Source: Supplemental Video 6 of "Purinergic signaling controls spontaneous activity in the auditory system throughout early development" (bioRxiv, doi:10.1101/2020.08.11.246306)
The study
The authors record and image spontaneous activity in mouse cochleae and auditory midbrain before hearing onset, and test which signals it depends on.

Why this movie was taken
To test the role of glutamate receptors in the activity of spiral ganglion neurons (SGNs) at birth. It shows an excised basal piece of cochlea from a P0 Snap25-T2A-GCaMP6s mouse; SGNs express the calcium sensor GCaMP6s (green, brighter when calcium rises). Left panel: baseline. Right panel: the +CNQX/CPP recording, with blockers of AMPA (CNQX, 50 µM) and NMDA (CPP, 100 µM) receptors added to the bath and left to equilibrate for 5 min before recording. The two recordings were made one after the other but play side by side. The dotted outline in the opening frame marks the SGNs. Confocal imaging at room temperature, 1 frame per second, 5 min per condition; the printed clock ends at 300 s. No scale bar is visible in the frames supplied.

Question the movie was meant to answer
Does blocking these glutamate receptors change spontaneous calcium activity in the SGNs, and if so, how?

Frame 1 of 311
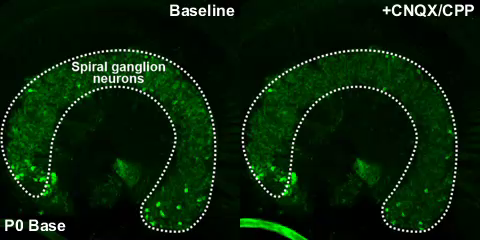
Spiral ganglion neurons are the first neurons of the hearing pathway. Each sends a peripheral process out to the hair cells and a central axon through the modiolus to the brainstem. Here their packed cell bodies form the outlined crescent; the organ of Corti should lie beyond its outer, convex edge, where little GCaMP6s signal appears, and the fainter patch inside the curve is probably central axons in the modiolus.

Before hearing begins, other work shows that supporting cells release ATP, triggering potassium efflux that depolarizes nearby inner hair cells. These release glutamate onto the neurons' AMPA and NMDA receptors [PMC7015667], and the resulting bursts raise calcium together in neurons serving the same stretch of cochlea. CNQX/CPP tests whether P0 neurons already need this synapse, or can be driven by ATP acting directly or by intrinsic excitability.

The opening picture is a still with stretched contrast, so it shows where the neurons lie, not their calcium at one instant. Most somata are dim, with scattered bright ones, especially near the two cut ends. Those at one end recur in both recordings, so some may be injured, calcium-loaded cells. The blocked ganglion looks dimmer, which could mean lower resting calcium, bleaching or simply display. A still cannot show activity.

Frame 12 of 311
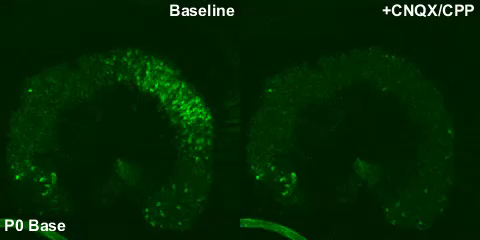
Neighbouring spiral ganglion neurons in the baseline ganglion have fired together, raising calcium across a continuous stretch of the crescent. The active band takes up a sizeable part of one limb and spans the ganglion's full width, with bright individual somata thinning out at both ends, while neurons elsewhere stay dim. Such a domain fits a shared drive from one region of the organ of Corti: probably supporting-cell ATP and potassium exciting adjacent inner hair cells, whose glutamate reaches many neurons at once. Firing of isolated cells would not produce it. Its onset and spread cannot be read here.

With CNQX/CPP, no comparable group is active. That would fit a glutamate requirement, but bursts are intermittent and the recordings were sequential, so one quiet moment is not yet evidence of block.

The bright cells at the cut end persist in both, which fits damage.

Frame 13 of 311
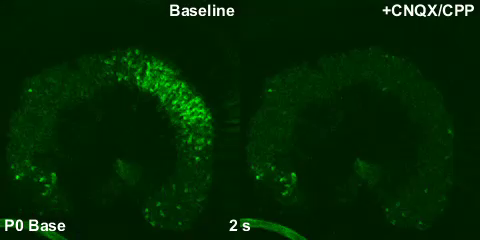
The neurons in the active domain are still accumulating calcium. Over this second, GCaMP6s brightens across the band, most clearly in its middle and in the group nearest the top of the arc, where a few sparse somata at the margin also become brighter. The domain's limits barely move, so the same neurons are being driven harder rather than a wave sweeping along the ganglion. That fits continued excitation from one patch of organ of Corti, with repeated spikes adding calcium faster than the cells clear it; GCaMP6s's slow decay at room temperature also helps the signal build up.

At the edges, bright somata lie among dim ones, probably because only some neurons there receive enough input to fire. The clock reads 2 s, so the burst began just before or at the start of recording.

The CNQX/CPP ganglion does not visibly change, which remains too short a sample to show block.

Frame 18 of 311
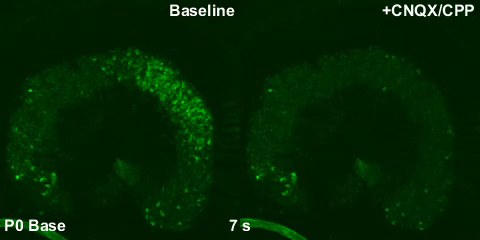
The burst is ending: the neurons of the active domain hold high calcium until about 4–5 s, then dim together over the next two to three seconds. Signal falls across the whole band without its borders travelling, and at 7 s the domain is still above its surroundings. This fits the shared drive switching off, with neurons pumping calcium out or into stores faster than new spikes bring it in. Probably the ATP and potassium around the hair cells are being cleared, so glutamate release falls. GCaMP6s unbinds calcium slowly, so firing likely dropped before the fading became visible.

Faint radial streaks beyond the domain's convex edge, probably bundles of the neurons' peripheral processes, also weaken. In the opposite limb, scattered somata become slightly brighter, without forming a coordinated band.

With CNQX/CPP, the neurons still show no grouped event; bright cells at the cut end stay bright, unlike the transient domain. A few seconds cannot establish block.

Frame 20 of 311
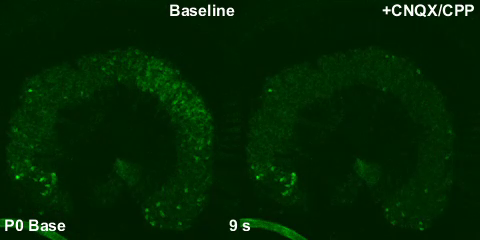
The neurons of the active domain continue to recover, and no new burst interrupts them. Between 7 and 9 s their calcium signal falls by almost half along the whole band, to about a third of its peak, leaving some somata brighter than their neighbours. The domain fades in place and its limits do not travel, which supports a shared input that has stopped or fallen sharply. The remaining glow probably reflects calcium clearance and slow GCaMP6s unbinding more than continued strong firing. Cells that stay brighter may have fired more, cleared calcium more slowly or simply express more sensor.

Neurons in the opposite limb look slightly brighter and more uniform, but the change is too small to call a second event.

With CNQX/CPP, two widely separated somata are active while their neighbours stay dim: one on the outer margin brightens within about two seconds, and one near the cut end without the bright cluster has been climbing since about 3 s. These are single-cell calcium rises, unlike the grouped baseline burst. They could be intrinsic activity or injury, and do not show whether coordinated bursts are blocked.

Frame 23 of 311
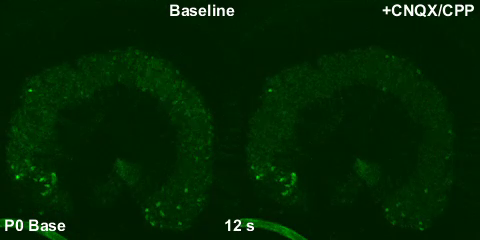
The neurons of the active domain have almost returned to resting calcium, so the burst, including its slow GCaMP6s tail, lasted about 12 s. At 9 s the band was still clearly above its surroundings, so my "weak patch" understated it. It then fades each second along its whole length, until at 12 s it nearly matches the opposite limb. The neurons are probably pumping out the calcium left by the burst, with little new input. Scattered somata within the band stay brighter, whether from slower clearance or more sensor. Bright cells at the cut ends do not follow the decline, further separating them from the shared event.

With CNQX/CPP, the single soma near the outer margin dims while its neighbours stay unchanged, consistent with a brief one-cell calcium rise. The blocked ganglion remains dimmer than baseline even now that the burst is nearly over, so the missing burst alone does not explain the difference; bleaching or lower resting calcium remain possible. Whether grouped bursts are blocked still needs a longer stretch.

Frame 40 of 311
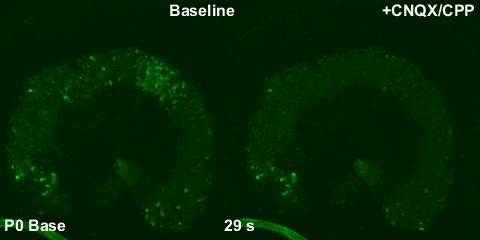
A second burst has begun in the baseline ganglion after roughly ten seconds of rest. The neurons of the first domain finish clearing their calcium by about 15–18 s and stay quiet through 25 s. At 26 s neurons near the top of the arc brighten weakly, and within two to three seconds a compact group spanning the ganglion's width is strongly active. This group overlaps the upper end of the first domain, while the rest of that limb stays dim. These neurons can therefore be recruited again without the whole earlier domain, probably because a smaller or shifted patch of organ of Corti is now releasing ATP.

About half a dozen scattered somata toward the opposite limb begin to brighten in the same one or two seconds and climb in step with the group. They are probably a sparse fringe of the same event, getting enough glutamate to fire only some cells. One soma at the inner edge is already up by 20–23 s, before the group, so it may be firing independently.

With CNQX/CPP, no grouped event appears through 29 s, which strengthens but does not settle the case for block. At 18 s the two ganglia look much closer in brightness, so much of the difference I noted at 12 s was probably the burst's residual calcium.

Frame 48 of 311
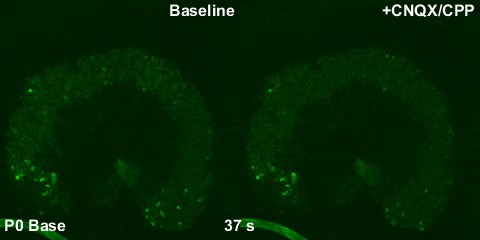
The second burst has run its course: the compact group of neurons holds high calcium at 29–30 s, is clearly falling by 32 s and is close to rest by 37 s. It is weaker and recruits fewer neurons than the first burst, yet both fall to about a third of their peak in roughly four to five seconds. Similar decay despite different extent suggests that the number of neurons recruited depends on how much of the organ of Corti is activated, while the fall is set by the end of transmitter release, calcium clearance and slow GCaMP6s unbinding. Total durations cannot be compared, because the first burst was already under way when recording began. The group again fades largely in place.

The scattered somata toward the opposite limb peak at about 29–31 s and dim alongside the group, so weak or partial input from the same event explains most of them better than chance. An exception is a second soma at the inner edge, beside an already bright one: it starts to rise with the burst but peaks only near 34 s, as the main group declines, so it may receive later input or fire on its own.

With CNQX/CPP, neurons show no grouped rise through 37 s, against two baseline bursts.

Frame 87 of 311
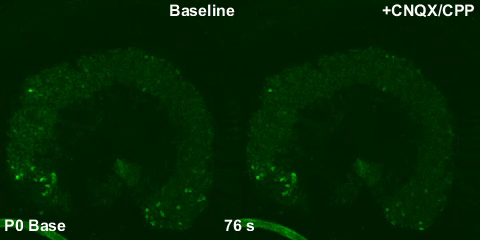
Baseline neurons now show sparse activity instead of another dense band. From about 43–44 s, some eight neurons on the shoulder of the limb opposite the second burst raise calcium together, most strongly toward the outer edge. They are brightest at 46–50 s and have largely recovered by 56 s. A few neurons farther along that limb join at about 51 s, as the first set declines. The shared onset suggests a common but weak drive, probably a small glutamate release that brings only some neurons to threshold, with the second set excited by spread or by a neighbouring release; chance overlap is less likely.

At 63–70 s a tight knot of neurons at the inner edge of the limb that carried the dense bursts fires, with one soma on the outer margin there. Near 70 s, neurons on the opposite shoulder and along its limb brighten, and most fade by 76 s. Some somata near the other cut end also fluctuate, so not all end cells are simply calcium-loaded by injury.

With CNQX/CPP, no grouped event is visible through 76 s. A few widely separated outer-margin somata brighten between 40 and 52 s, and one of them again around 56–61 s. These cells can still raise calcium, possibly intrinsically or through ATP, so the missing bursts are not simply sensor failure.

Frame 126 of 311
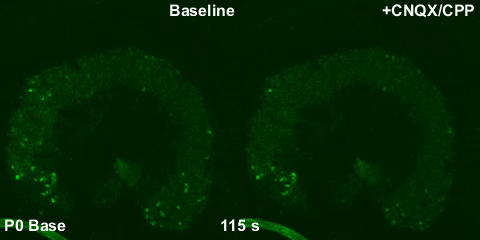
Baseline neurons remain active, but in sparse sets rather than a dense band. At 89 s two or three neighbouring somata near the top of the arc brighten briefly and are dim again by 96 s. Toward the cut end without the dense cluster of persistently bright cells, a few neurons flash at about 77–82 s, again at 91–96 s, and others follow from 100 to 115 s, so this small sector keeps being re-excited. Between 108 and 115 s, several somata along the other limb, separated by quiet cells, become bright. Weak glutamate release that brings only the most excitable neurons to threshold could explain this, as could chance overlap of intrinsic activity; the last group may also be an event just starting.

With CNQX/CPP, no group lights up through 115 s. One soma on the outer margin is bright at 82–89 s, dims, then brightens again at 108 s, and another there brightens at 89 s. A soma at the matching position is also active in baseline, so this is probably the same cell firing without these receptors, intrinsically or through ATP. Isolated activity therefore survives while grouped events remain absent.

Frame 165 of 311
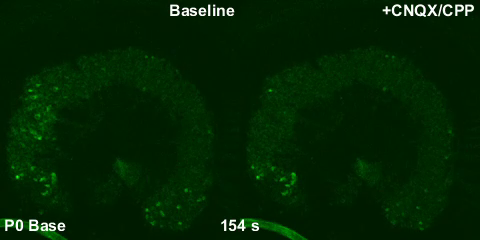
The baseline ganglion has returned to grouped bursts. Around 117–118 s neurons along the limb that ends in the persistently bright cluster ignite together, reach their peak near 120 s and are still densely active at 122 s, most strongly toward the outer edge. The scattered neurons seen at 115 s were mostly not brightening into this burst, so they were at best a weak prelude. As it ignites, single somata on the shoulder and toward the top of the arc light up too, a sparse fringe beyond the dense part. The band dims by 128 s and stays near rest from 134 to 148 s. By 154 s a second, looser and weaker group is active in the same limb, shifted toward the shoulder and the inner edge, with some overlap. Separate release sites in the organ of Corti, each exciting its own set of hair cells, would explain neighbouring neurons being recruited in different combinations.

A soma at this limb's cut end is bright at 115–122 s and dark by 128 s, so at least one cell there can still recover from high calcium.

With CNQX/CPP, only isolated somata fluctuate, on the outer margin and at the cut ends. The strongest is one neuron inside the persistently bright cluster: its signal more than doubles within about two seconds near 137 s, stays up for some 15 s, then falls. So that cluster is not made only of inert, injured cells. The absence of groups through 154 s, against four baseline bursts, now strongly favours glutamate receptors as the route that coordinates these neurons.

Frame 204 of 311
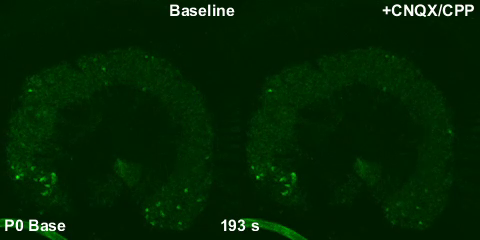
The baseline neurons end their dense burst and pass into a quieter spell with one small, shared event. The group active at 154 s loses most of its calcium signal by 160 s and is near rest by 167 s, again fading in place. By 174 s, four or so somata near the top of the arc are bright among quiet neighbours, strung across the ganglion from outer to inner edge. They dim over the next 10–20 s, not all at the same rate. This arrangement suggests weak release from a short stretch of inner hair cells, bringing only some neurons of one narrow sector to threshold; coincident intrinsic firing remains possible.

One soma on the outer shoulder stays bright in both recordings, so it probably has high resting calcium or more sensor.

With CNQX/CPP, even a sparse cluster like this is absent. The outer-margin soma of the opposite limb dims, then brightens again at 193 s, so blocked neurons can still generate calcium rises individually.

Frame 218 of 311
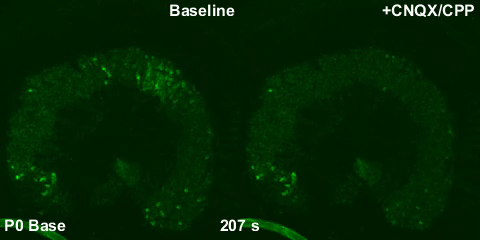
A dense burst has started in the baseline ganglion, driving neurons across its full width just past the top of the arc, in the limb away from the persistently bright cut end. They are quiet at 205 s and strongly active by 207 s, so calcium rises within about two seconds, much faster than earlier bursts faded. This fits abrupt, shared glutamate release from one stretch of hair cells, apparently near the second burst's site.

One outer-margin soma there brightens at 198 s and stays up, so it may be more excitable or firing on its own. Across a quiet gap, the sparse sector active at 174 s reactivates from about 200 s, and strengthens at 207 s as the dense group ignites. That timing suggests partly shared drive, though two nearby release sites could coincide.

With CNQX/CPP, no group appears; the outer-margin soma bright at 193 s simply dims. This fifth dense baseline burst strengthens the case that coordination needs glutamate receptors.

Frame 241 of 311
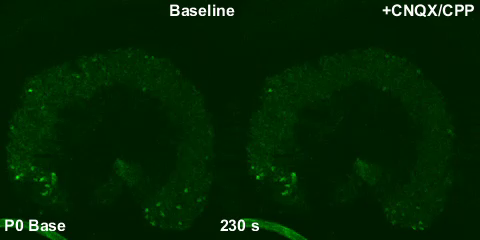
The neurons of the dense burst have switched off, while those in the sparse sector across the quiet gap keep firing on their own schedule. The dense group peaked at about 208 s and by 211 s has lost some 40% of that signal along its whole length. A few neurons at its lower edge came up about a second after the core, so they still look brighter than at 207 s; that lag is too short to tell spread along the organ of Corti from weaker input reaching threshold later. By 215 s most of the group's calcium signal is gone.

The sparse sector outlasts it: its brightest pair fades from 218 s, yet other somata brighten by about 222 s, some farther along toward the shoulder and a few inside the gap that was quiet before, before the set dims by 226–230 s. This changing membership weakens my suggestion of a partly shared drive and favours a separate, weaker release site recruiting neurons in turn.

With CNQX/CPP, one outer-margin soma brightens at 215–218 s and dims by 222 s, and a few cut-end somata look brighter at 230 s. Neurons can still raise calcium, but no domain forms.

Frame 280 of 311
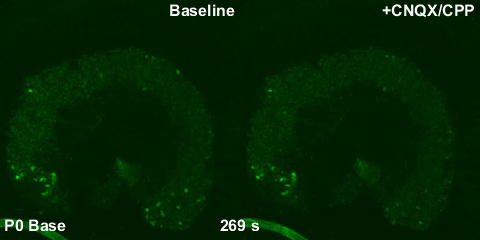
The baseline neurons have entered a long rest, with no dense burst since the last one faded around 215 s. The sparse sector loses its last bright somata by about 243 s, and the limb settles to a low, even calcium level. Probably no nearby patch of organ of Corti is releasing enough ATP to drive its hair cells. One neuron on the outer margin of the opposite limb brightens by 262 s and stays up at 269 s while its neighbours remain dim, so it is probably firing intrinsically rather than joining a shared event.

With CNQX/CPP, a soma at the matching position brightens faintly around 250 s, and another farther along the margin around 262 s, again without neighbours. During this lull the two ganglia behave alike, suggesting that the blockers remove shared bursts but spare single-cell activity. Baseline was also without dense bursts for over a minute after the second one, so this pause is ordinary; the blocked ganglion's 269 s without a domain is not.

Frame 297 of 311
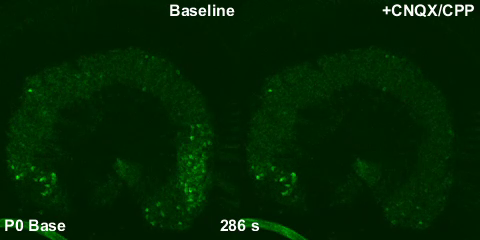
The rest ends with a sixth dense burst, and these baseline neurons are recruited in two stages. At 273–278 s several somata on the shoulder of the opposite limb flash together and start to fade. Beginning a second or two later, scattered somata brighten in the lower part of the limb away from the persistently bright cut end, several strung across the ganglion's width among quiet neighbours. They change little at 280 s and weaken slightly by 283 s. By 286 s, nearly all the neurons around them are active from inner to outer edge. A small glutamate release probably brought only the most excitable neurons to threshold, before stronger hair-cell excitation recruited the rest; two separate releases from nearby sites would look similar. The shoulder set lies too far away to share one patch of hair cells, so it was probably driven by its own weak release. The abrupt ignition argues against gradual spread between neurons.

The outer-margin neuron that was bright at 269 s has dimmed by 272 s, so its calcium rise was transient.

With CNQX/CPP, one outer-margin soma brightens near 278 s and fades, but the matching region forms neither the sparse set nor a dense domain. Both stages therefore probably depend on glutamate receptors.

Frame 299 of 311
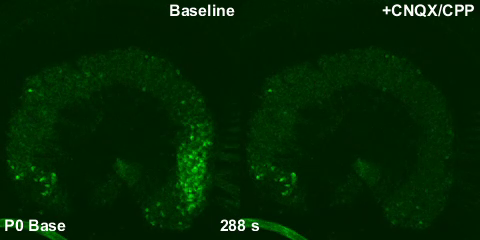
The neurons of the sixth burst are being driven harder, in place. From 286 to 288 s their GCaMP6s signal climbs each second across the ganglion's full width, most strongly in the middle and lower parts of the band, while the main borders hardly move. Excitation therefore had not peaked at 286 s, and calcium is still entering faster than these cells clear it, probably because their hair cells keep releasing glutamate.

Beyond the band's upper edge, toward the top of the arc, a few separated somata brighten by 288 s. They probably receive weaker input at the fringe of the active hair cells, or the release is widening slightly. Radial streaks outside the convex edge also brighten beside the active band, so calcium probably rises in the neurons' peripheral processes too, linking the burst to fibres that reach the organ of Corti. Which end fires first cannot be resolved at one frame per second.

With CNQX/CPP, neither the matching somata nor their processes visibly respond.

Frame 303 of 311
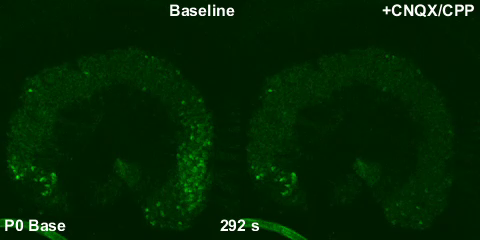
The sixth burst has peaked, and its neurons are now clearing calcium faster than it enters. Their GCaMP6s signal holds near its maximum through about 289 s, then falls each second, leaving the band at about half its peak at 292 s. It dims across the ganglion's width without its borders travelling, as in earlier bursts, so the shared glutamate drive has probably weakened for all these cells at once.

The radial streaks outside the convex edge rose with the somata but fade sooner: by 292 s they keep only about a fifth of their own peak. If these are peripheral processes, thin fibres would be expected to clear calcium faster than cell bodies because they have more membrane per volume. A few separated somata beyond the band's upper edge decline less, perhaps because they keep firing independently.

In the opposite limb, two or so somata beside the persistently bright cluster brighten abruptly at 291–292 s, a separate small event far from the dense band.

With CNQX/CPP, one or two outer-margin somata near the top of the arc brighten slightly by 292 s, without recruiting neighbours.

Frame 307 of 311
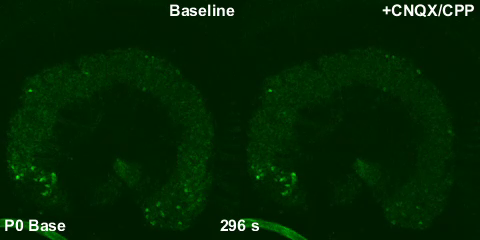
The neurons of the sixth burst are returning to rest, with calcium removal now outpacing any remaining entry. Their GCaMP6s signal drops most between 292 and 294 s, then more slowly, and by 296 s the upper part of the band nearly matches quiet ganglion while a few somata in the lower part still glow. Those cells probably fired more or longer, clear calcium more slowly, or express more sensor. The signal takes about five seconds to fall from its peak to a third, close to the first two bursts, so recovery time again seems set by falling drive, calcium clearance and slow sensor unbinding.

The separated somata beyond the band's upper edge also fade by 295–296 s, so my suggestion that they kept firing independently now looks weaker; they were probably part of the same event.

With CNQX/CPP, one outer-margin soma past the top of the arc brightens around 295–296 s, and another farther down does so faintly, without neighbours. Single-cell calcium rises thus persist late in the block, while grouped bursts remain absent against six at baseline. No washout is shown, so rundown is not formally excluded.

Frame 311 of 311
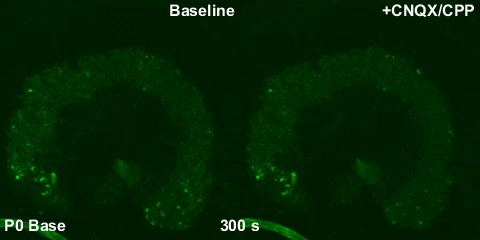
The neurons of the sixth burst complete their recovery, and no new dense burst begins before the recording ends. Their calcium signal keeps falling slowly after 296 s, and by 300 s most of the limb is low and even. This slow tail probably reflects the last calcium removal and GCaMP6s unbinding. Several somata toward that limb's cut end remain bright, either because they clear calcium slowly or because they have higher resting calcium.

Sparse activity continues in the opposite limb. Somata beside the persistently bright cluster are still above rest, another nearby climbs until about 298 s, and two farther up that limb are just brightening at 299–300 s, so a further event may be starting as the recording stops.

With CNQX/CPP, the outer-margin soma past the top of the arc keeps brightening to about 299 s, while its neighbours remain quiet.

Over the two recordings, baseline neurons produced six dense bursts and the blocked ones none, yet single cells still raised calcium. Coordinated activity at P0 therefore probably needs ionotropic glutamate receptors, most likely at hair-cell synapses, while some isolated activity does not. Applying both blockers together cannot separate AMPA from NMDA receptors, and without washout, rundown remains possible.

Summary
Spiral ganglion neurons at birth are probably driven from the organ of Corti: other work shows that supporting cells release ATP, and the potassium that follows excites neighbouring inner hair cells, which release glutamate onto the neurons [PMC7015667]. At baseline, groups of neighbouring neurons raised calcium together in six bursts: about 0–12 s (already under way at the start), 26–37 s, 117–128 s, 151–160 s (looser and weaker), 205–215 s and 285–298 s. Four arose in the limb away from the persistently bright cut end, and two in the other limb. The five onsets that were recorded took a few seconds, and bursts faded largely in place; the first, second and sixth fell to about a third of peak in roughly five seconds despite different sizes, as expected when a local drive stops and calcium is slowly removed. Sparse sets fired between bursts, near 44–56, 63–70, 89, 170–180, 200–243 and 273–283 s, and again from 291 s; scattered neurons also preceded the sixth burst. With CNQX/CPP, no domain formed in 300 s, although isolated somata, mostly on the outer margin and at the cut ends, still brightened and dimmed, for example near 56, 108, 137–153, 193 and 278 s.

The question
Yes: blocking these receptors abolished the grouped bursts but spared some single-cell calcium rises. By one and the same threshold, about 120 sites were active at baseline and about 18 under block. Neighbouring active cells were correlated at about 0.5 at baseline and near zero under block. The movie answers clearly for this one explant: compare frames 12–18, 40, 165, 218 and 297–303, where baseline neurons form domains and blocked neurons do not. Frame 280, during a baseline lull, shows the two conditions looking alike, so single frames can mislead; the full 300 s matters. Surviving transients (frames 126, 241 and 311) argue against sensor failure. The mechanism is only partly answered. The blockers were combined, so AMPA and NMDA roles are not separated; hair cells were not imaged; and without washout or a time-matched control, rundown remains possible. In the study's companion movie, blocking the supporting cells' P2RY1 receptor also removed the correlation between neighbours but left many neurons active, which fits the same pathway.

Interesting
1. Neurons keep firing alone under block. Away from the cut ends, five of eight lay in the outer quarter of the ganglion, against about one in ten active cells at baseline, and some positions were also active at baseline. They could be type II neurons, whose somata lie toward this edge in somewhat older mice [PMC3207869, PMC8239239] and which respond strongly to ATP before hearing [PMC8589282], or intrinsically excitable cells. In older cultured cochleae an AMPA blocker stopped all recorded spiking of these neurons [PMC7015667], so this activity may be a feature of birth or of a rare class. The activity is certain, the edge bias rests on few cells, the identity is a guess. Test with type II markers after imaging, and with purinergic blockers.

2. Recruitment varies from sparse sets to dense bands. Scattered neurons preceded the sixth burst, and single somata far outside the dense part rose in step with the second and third. Neurons may differ in threshold or synaptic strength. Moderately sure; separate release sites could look similar. Test by imaging hair cells and neurons together, or with graded hair-cell stimulation.

3. The cluster at one cut end is only about a tenth dimmer under block, like the ganglion as a whole, whereas the other cut end is about a quarter dimmer. Neither recording dims appreciably over its 300 s, so bleaching during imaging is not evident. The weaker end may have lost tonic glutamate drive, or shifted slightly in focus. The cluster is probably partly injured, but one of its neurons fired strongly under block, so it is not all dying cells. Low confidence. Test with a viability dye, a vehicle control and washout.

